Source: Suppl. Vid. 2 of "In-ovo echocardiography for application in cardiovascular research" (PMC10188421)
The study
The authors test whether a small-animal ultrasound system can assess heart structure and function in non-anesthetized chicken embryos (white leghorn, Gallus gallus) inside opened, incubated eggs, at embryonic days 8 to 13.

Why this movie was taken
It is a greyscale B-mode cine loop of one embryo's heart, Vevo 3100, 50 MHz probe. The printed label "Meto Iso Egg, 7 base" suggests a baseline recording, before drug, from the metoprolol experiment (done on day 13); age and treatment are not otherwise stated. Brightness is echo strength; there are no dyes or Doppler colours. The intended modified five-chamber view covers both ventricles, both atria and the aorta, but nothing is labelled in the image. Single panel; depth scale at right, 2 to 10 mm. The counter runs 1 to 100 at "1/2X" playback; no clock is printed. The BPM and RR readouts and flat trace below are instrument displays and may not reflect the embryo.

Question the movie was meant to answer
Which parts of the heart can be distinguished, and how do they move over time?

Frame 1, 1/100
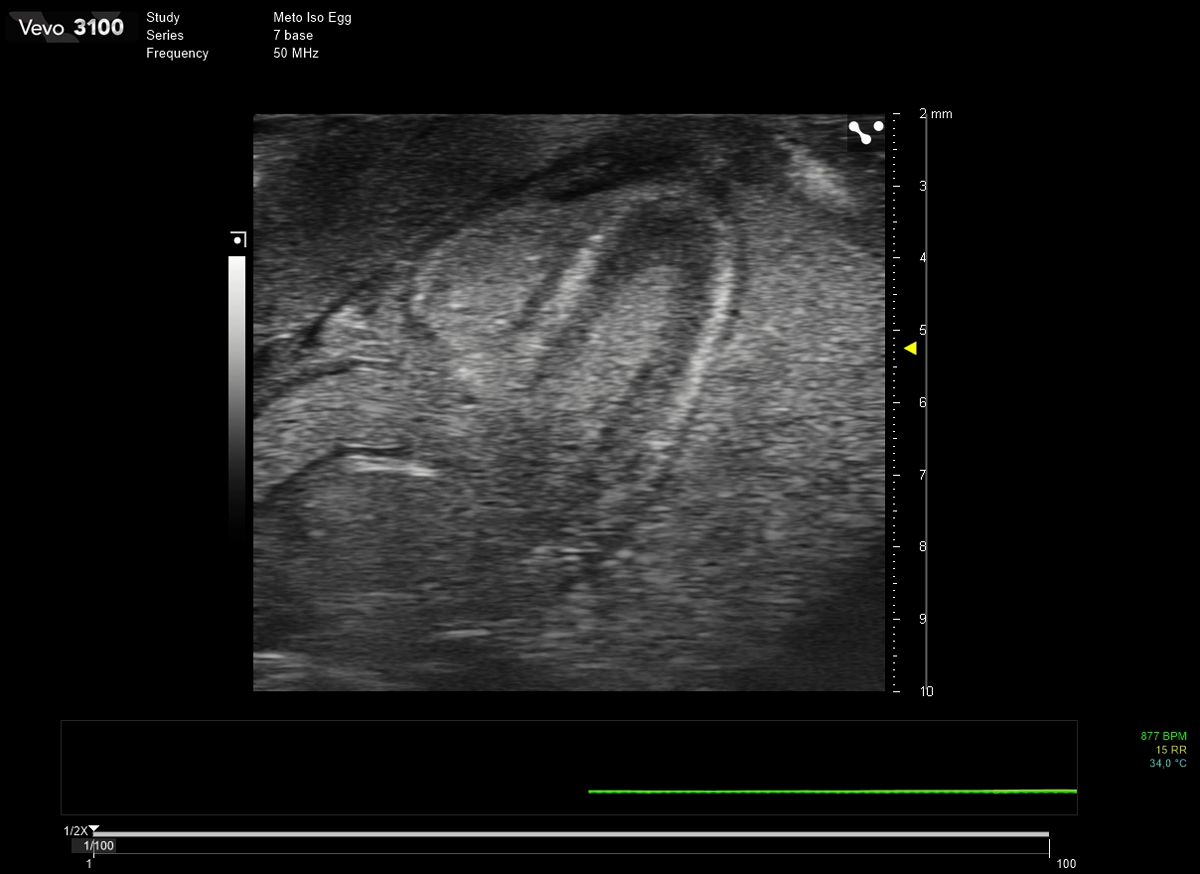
The heart of a late-stage chick embryo, possibly day 13, lies in its pericardial sac with the ventricular apex toward the probe. By this age a bird's heart normally has two ventricles separated by a septum. Pacemaker-driven excitation contracts the atria, then the ventricles, while valves keep flow one-way; openings between the atria still let blood bypass the lungs, because the chorioallantois does the gas exchange. This probable baseline asks whether walls and chambers can be resolved and followed through the beat. Later, metoprolol would block β1-receptors, and "Iso" probably means isoproterenol, which stimulates β-receptors.

Both ventricles hold blood. Nucleated avian erythrocytes probably scatter 50 MHz sound strongly, so the grey, speckled interiors are probably blood and the darker bands around them myocardium. One elongated ventricle, probably the left, has thick dark muscle curving around its apex at about 3–4 mm depth, with the speckled blood reduced to an oblique pool below it. A bright-cored, dark-edged septum separates it from the rounder, probably right, ventricle. A bright layer runs along the opposite free wall, with dark muscle between it and the blood, and a thin dark space over the heart is probably pericardial fluid.

Atria, valves and aorta are not clearly identifiable toward the base. The thick apical muscle would fit a heart already contracting, but one frame cannot fix the cardiac phase, and 877 BPM is implausible for a chick embryo.

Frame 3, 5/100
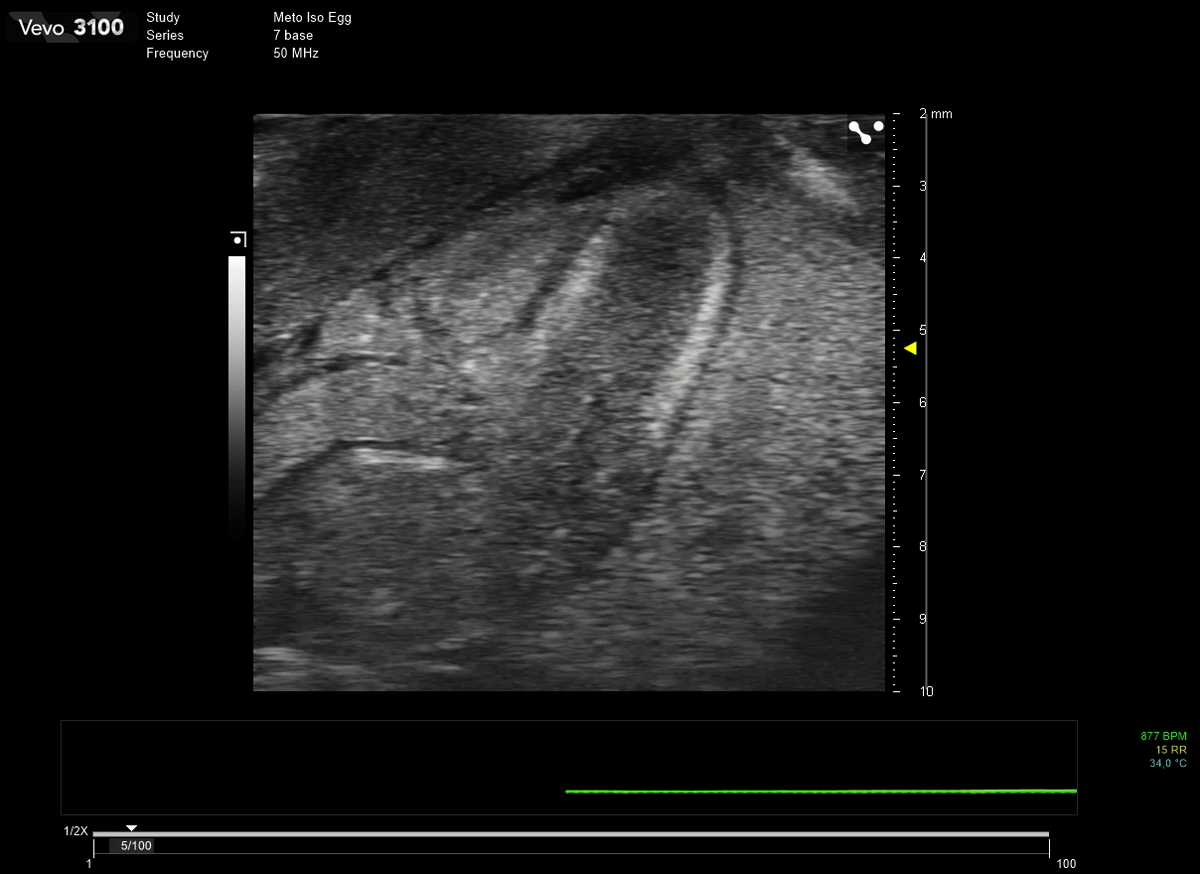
Both ventricles are late in contraction. Excitation has released Ca²⁺ in the cardiomyocytes, whose sarcomeres shorten; muscle keeps its volume, so the walls thicken inward and squeeze the blood toward the base. In the probable left ventricle, dark myocardium has closed over the apical part of the speckled blood pool, leaving no clear lumen between septum and free wall. Most of this closure is already present at 4/100 and it slows by 5/100. The probable right ventricle also flattens as its rounded free wall draws toward the septum, which fits near-synchronous activation. The apex barely moves and the base rises only about 0.1 mm, so this last part of ejection is mainly inward squeezing, though some motion out of the image plane is possible.

The first frame was therefore probably already in ejection, because its apical muscle was thick and its blood pool had narrowed. The bright free-wall layer lies within the muscle, perhaps because mid-wall fibres scatter differently. Ejection is inferred, since no valve or aorta is clearly resolved.

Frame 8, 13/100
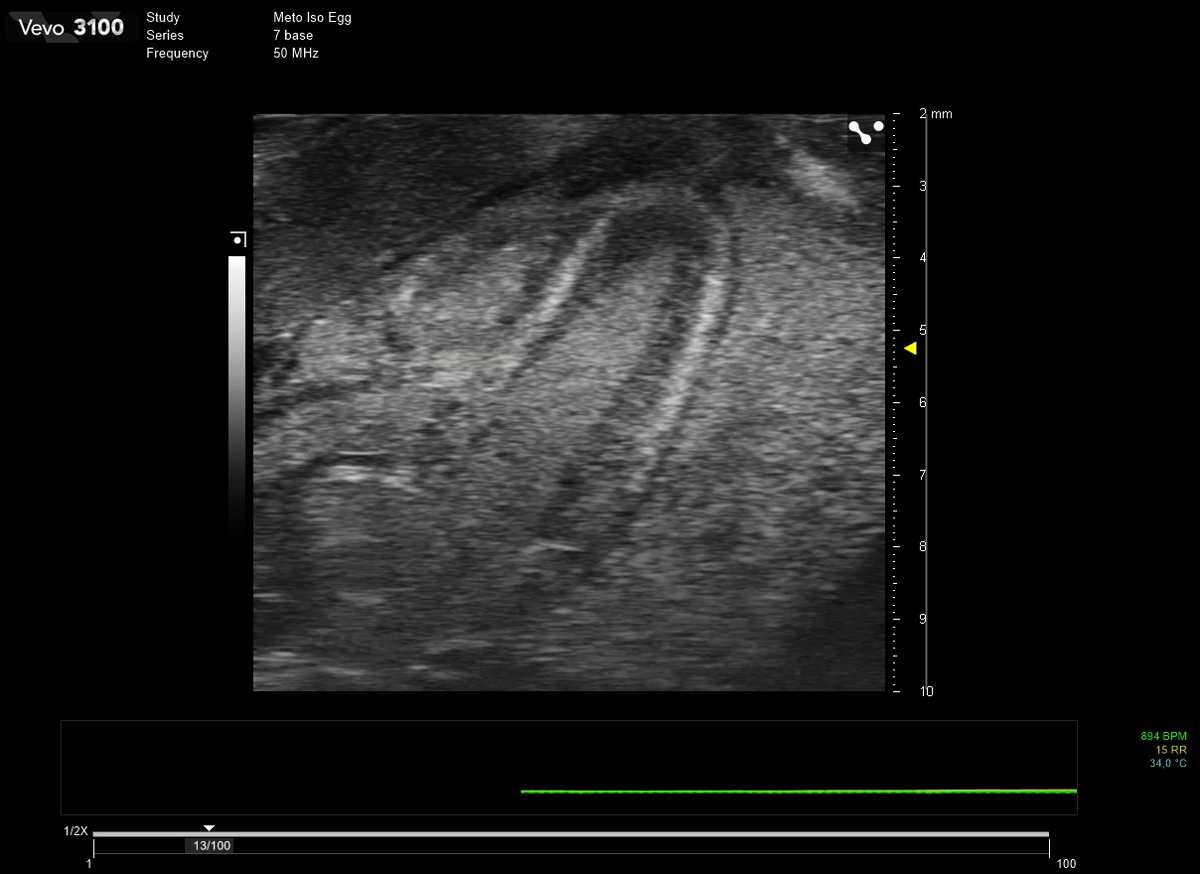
The ventricles have passed from end-systole into relaxation and early filling. The probable left ventricle stays closed through about 8/100. Speckled blood then reappears between septum and free wall by 10/100, and by 13/100 the lumen reaches almost to the apex, where a dark muscular cap remains. Underneath, SERCA and Na⁺/Ca²⁺ exchange are probably clearing cytosolic Ca²⁺, so crossbridges detach, pressure drops below atrial pressure and blood enters from the base.

The septum and free wall thin as they move apart. Dark muscle now separates the bright free-wall layer from the blood, supporting a mid-wall position, and this layer extends further toward the base, which fits lengthening fibres. The probable right ventricle also regains some roundness.

A speckled channel at the base, wide during contraction, has narrowed; it could be an emptying atrium or a recoiling artery. A short bright echo near 8 mm might be an atrioventricular leaflet, but no valve opening is resolved.

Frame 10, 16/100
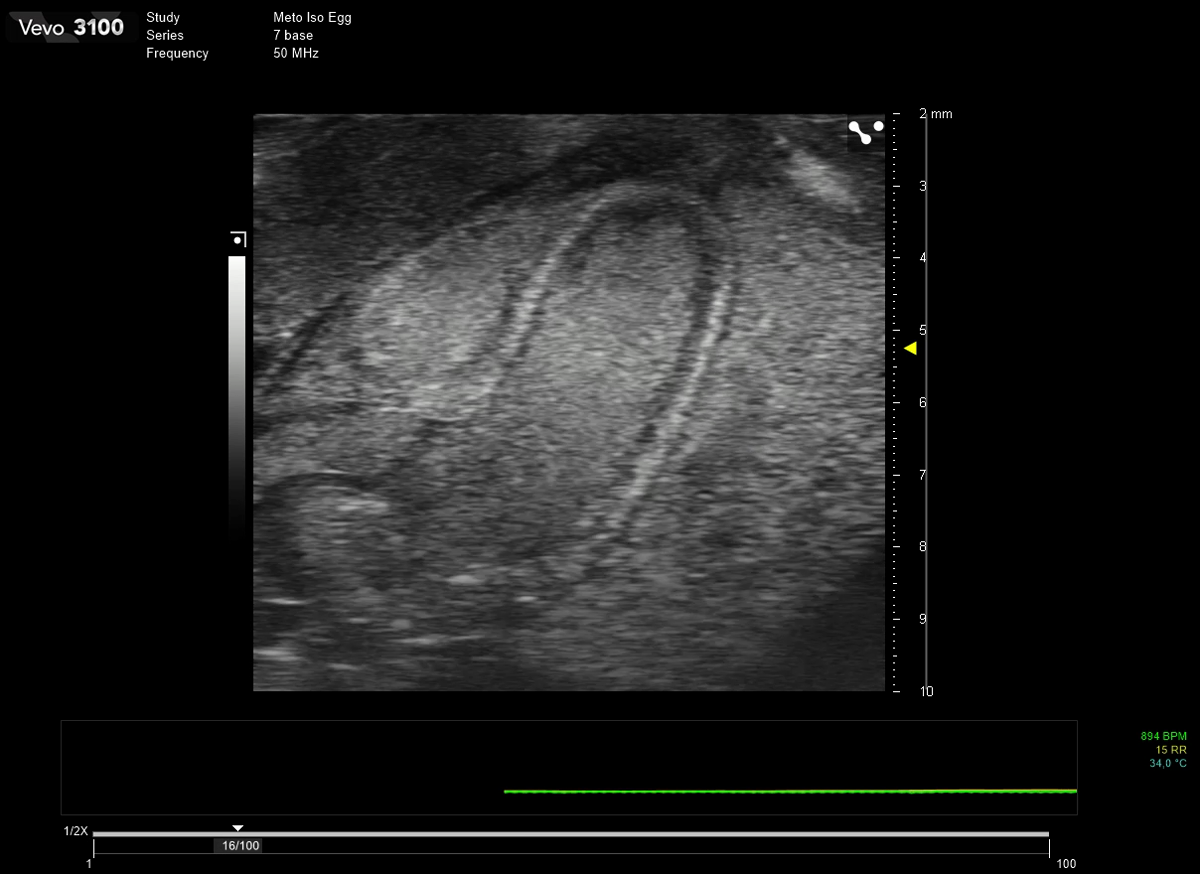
Both ventricles are filling quickly, and the myocardium is being stretched by incoming blood. In the probable left ventricle, speckled blood now occupies nearly the whole cavity. The apical muscle cap still present at 14/100 has thinned to a narrow rim by 16/100, and the free wall thins with it as relaxed fibres lengthen. The probable right ventricle swells and rounds over the same interval, so the two sides fill together.

The heart also lengthens: bright tissue at the base moves from about 7.0 to 7.4 mm depth while the apex stays nearly fixed, as expected if the atrioventricular plane is moving back from the apex. It moves about three times faster here than from 10 to 13/100. This acceleration could be continued passive filling or an atrial contraction; younger, day-5 chick embryos have separate passive and active inflow peaks (PMC6527763). No atrial wall is resolved well enough to decide.

The short echo proposed as a leaflet cannot be followed reliably, so that identification remains weak.

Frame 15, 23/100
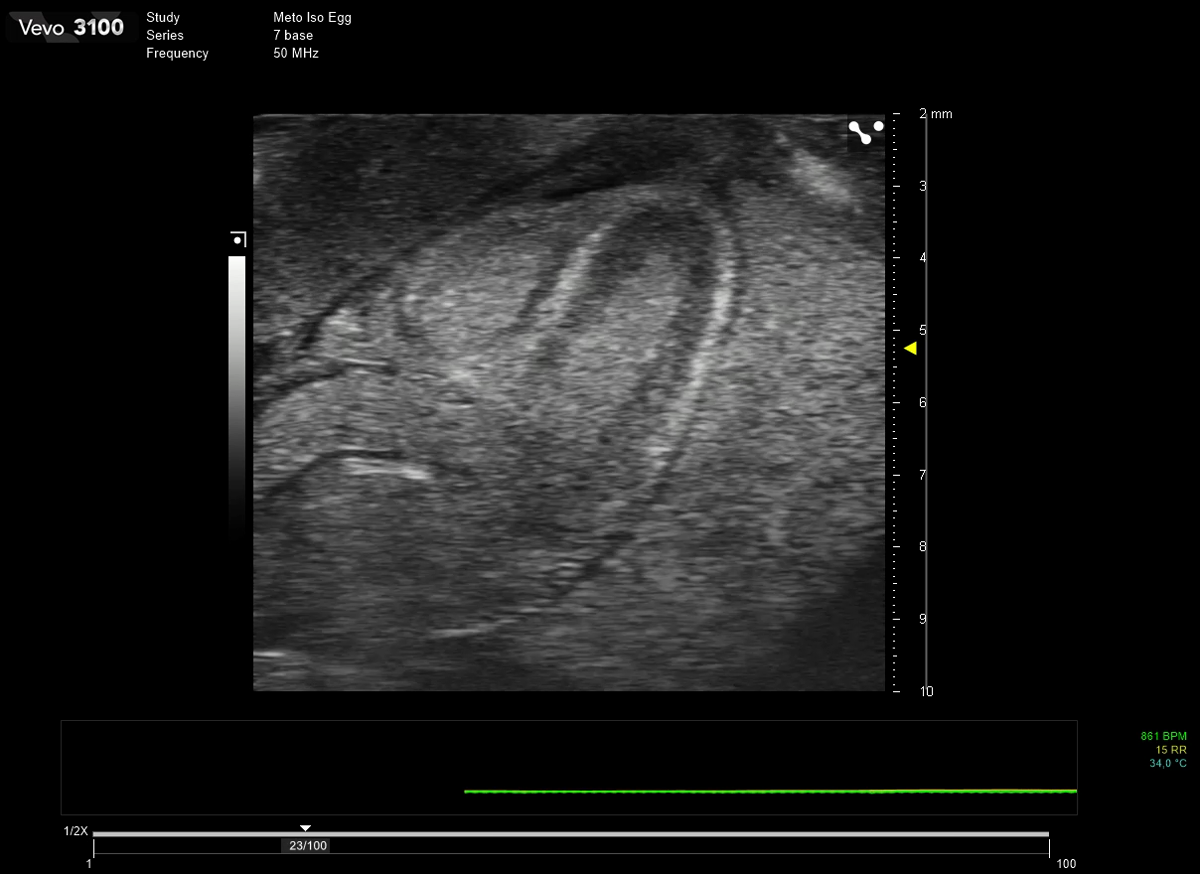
The ventricles have finished filling and begun a second contraction. The probable left ventricle stays almost full through 18/100, so filling is essentially complete. By 20/100 its bright free-wall layer is already shortening from the base while the lumen is still wide. By 23/100 dark muscle thickens along the septum, free wall and apex, narrowing the speckled blood to an oblique pool, presumably as a new Ca²⁺ transient re-engages crossbridges. The probable right ventricle also shrinks, its outer wall drawing toward the septum.

The bright basal tissue moves from about 7.4 to 6.95 mm while the apex barely moves, so early contraction shortens the heart lengthwise as well as squeezing it inward.

The speckled basal channel widens again, from about 0.9 to 1.2 mm, during contraction. This favours an artery distended by ejected blood, perhaps the aorta, but an atrium refilling as the atrioventricular plane moves toward the apex would also fit. A dark-edged curve emerging near 8–9 mm might be atrial wall. The heart is now close to its state at 1/100, so one beat probably lasts 22–23 counts.

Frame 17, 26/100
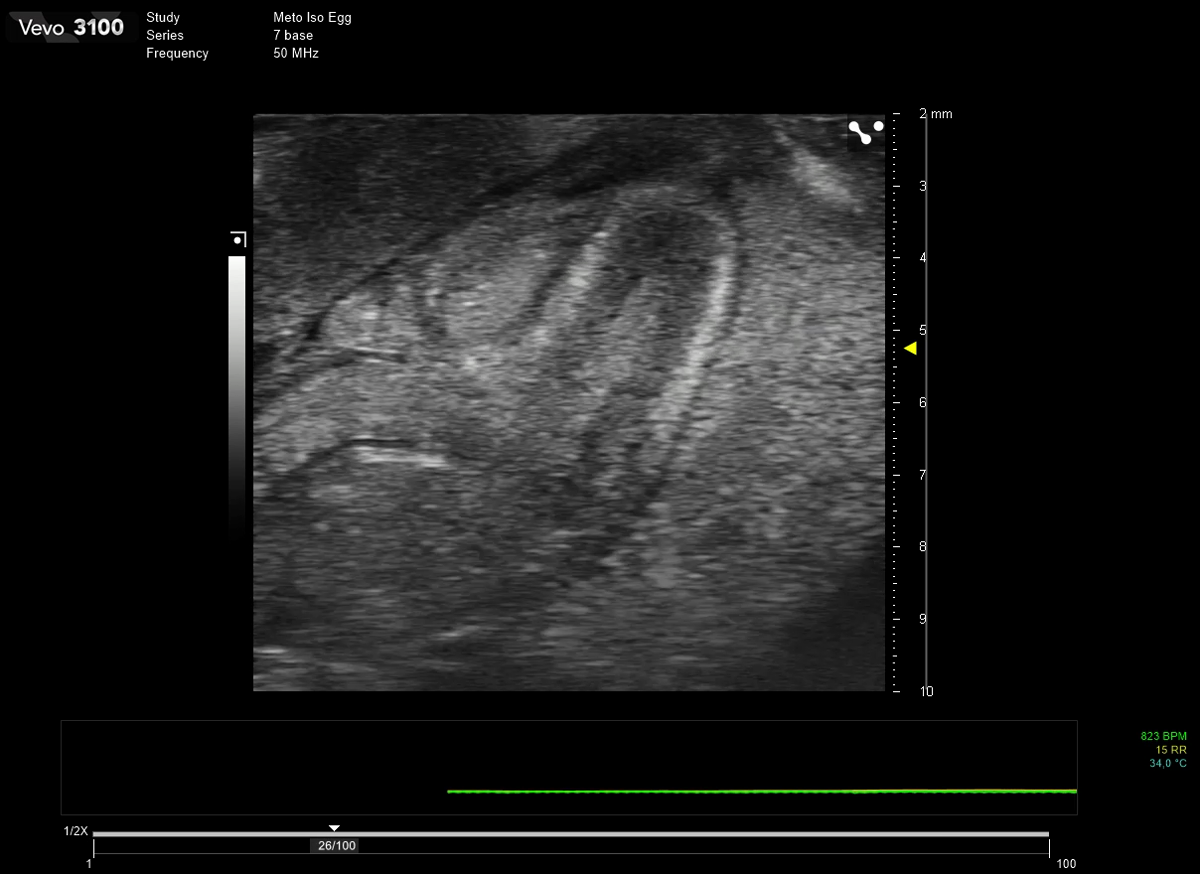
Both ventricles are deep in ejection. Cardiomyocytes probably still have high cytosolic Ca²⁺ and keep shortening. In the probable left ventricle, muscle thickens from the septum, free wall and apical cap, reducing the speckled blood to a thin oblique strip, mostly after 24/100. The bright mid-wall layer becomes shorter and broader, and the basal bright tissue rises slightly further, from about 6.95 to 6.75 mm, while the apex stays fixed. The probable right ventricle shrinks alongside, its outer border moving clearly toward the septum.

The basal channel shifts toward the apex with the base and is already slightly narrower than at 23–24/100, about 1.1 against 1.2 mm. A vessel whose runoff begins to exceed inflow would narrow like this, whereas a filling atrium should keep enlarging. Its speckle also runs almost continuously into the remaining left ventricular strip, which strengthens the reading as outflow tract or aorta, although no valve is resolved.

The curve tentatively called atrial wall is no longer distinct, which neither supports nor excludes that identification.

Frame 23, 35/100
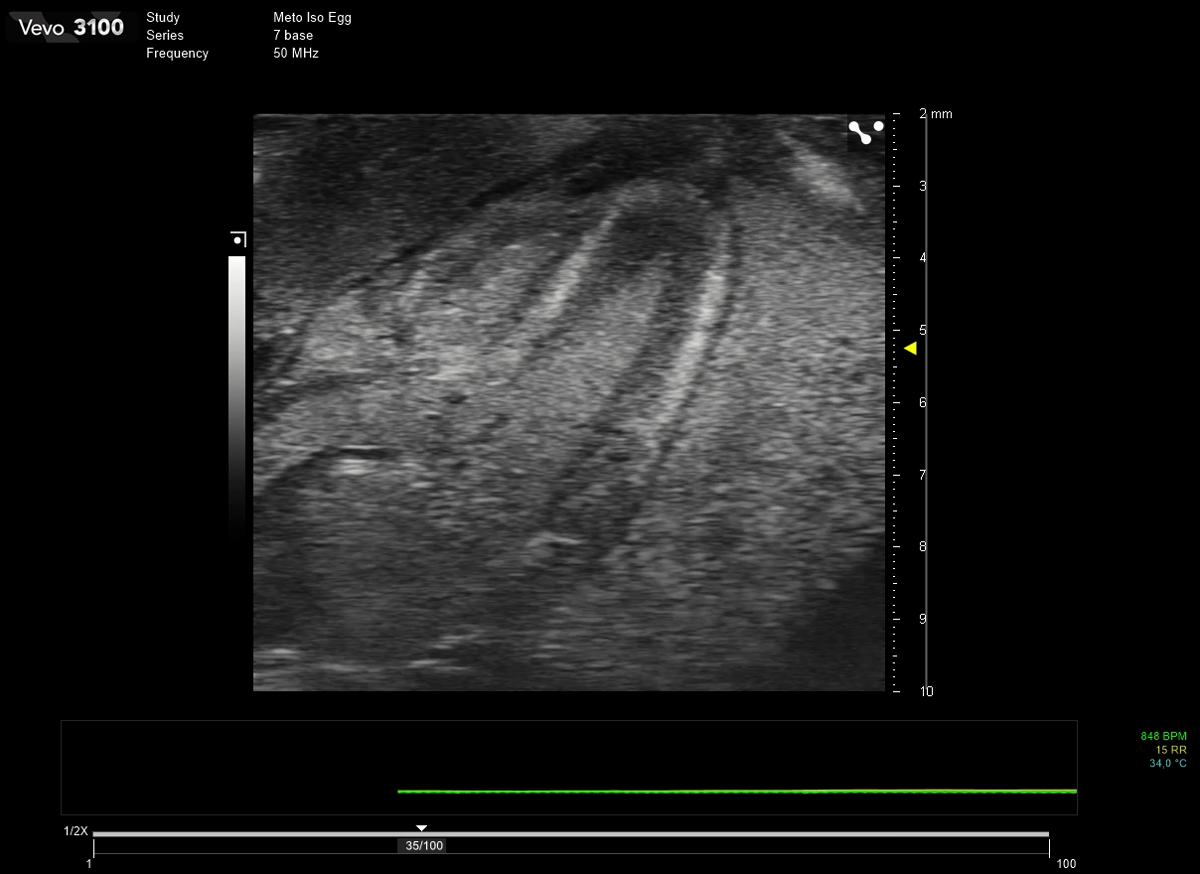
The ventricles have finished squeezing and are relaxing and refilling. The probable left ventricle loses nearly all its speckled blood by 27–29/100 and stays closed to about 30/100. Crossbridges probably hold that end-systolic shape until Ca²⁺ removal lets pressure fall below atrial pressure. Speckle seeps back at 32–33/100, then expands quickly. By 35/100 blood separates septum from free wall up to a thick apical cap, and the mid-wall layer has lengthened and slimmed. The probable right ventricle is too blurred to time separately.

Closure and reopening both repeat about 23 counts after the first beat, giving a regular rhythm.

The basal channel keeps narrowing from about 1.1 mm at 27/100 to 1.0 mm at 32–35/100, mostly before the lumen clearly reopens, which favours arterial recoil over an emptying atrium. A broken row of dark marks also appears across its ventricular mouth at about 33–35/100, which would fit a closed aortic valve, though no leaflet is seen moving. The short echo near 8 mm returns at the same phase as before, so it is probably real tissue, perhaps an atrioventricular leaflet or annulus.

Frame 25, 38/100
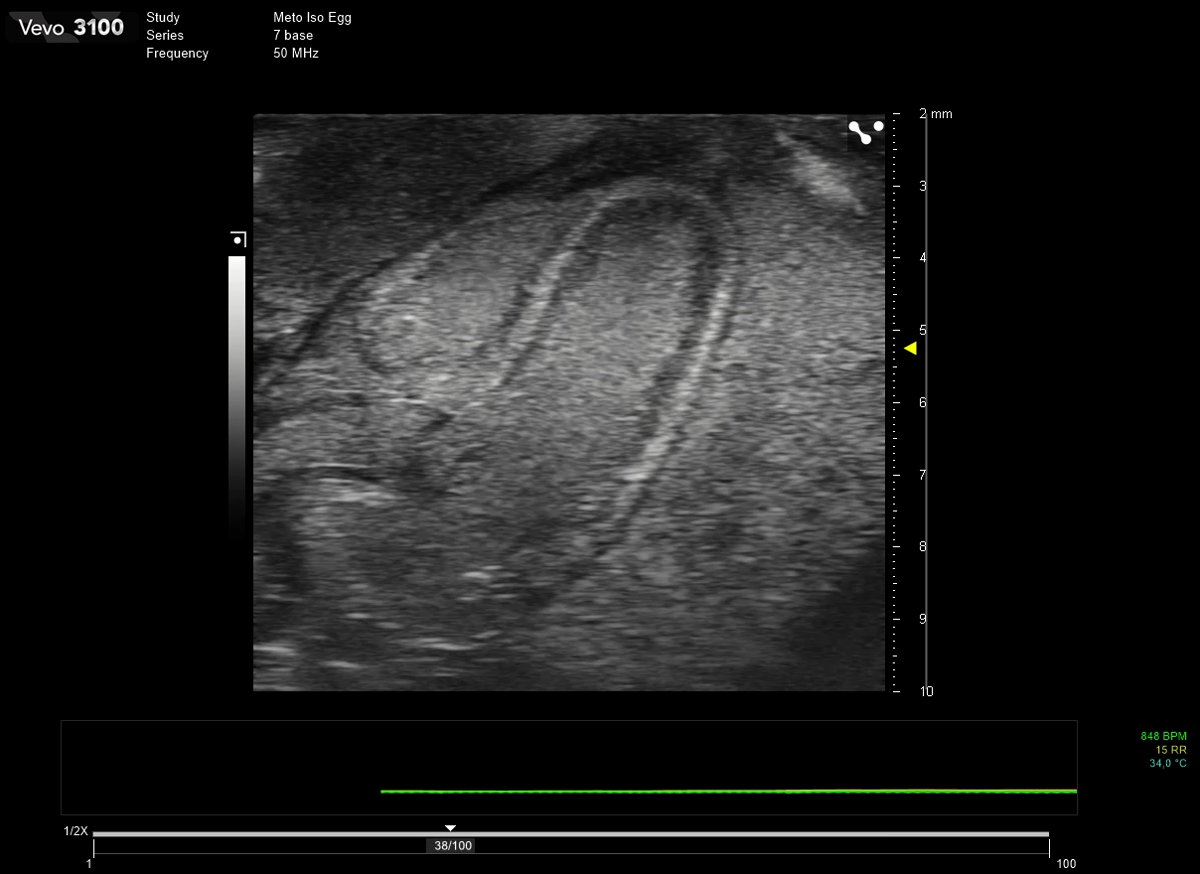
The ventricles receive their last large inflow and reach near end-diastole. The probable left ventricle still has a clear apical muscle cap at 36/100. By 38/100 speckled blood fills the cavity almost to the apex, the cap is a thin rim, and the septum and free wall are slimmer as relaxed fibres stretch. The probable right ventricle rounds out simultaneously. Bright basal tissue hardly moves from 35 to 36/100, then drops from about 7.0 to 7.3 mm by 38/100 while the apex stays put.

This acceleration repeats the 14–16/100 step about 23 counts later. That recurrence modestly favours atrial contraction pushing blood in and drawing the atrioventricular plane away from the apex. Atrial wall is still unresolved, so late passive filling remains possible.

The basal channel moves with the base, and its apex-side border now appears nearly continuous with the septum, as expected for an aortic root. Short dark bands near its ventricular end might be annulus or closed valve, but no leaflet motion is resolved.

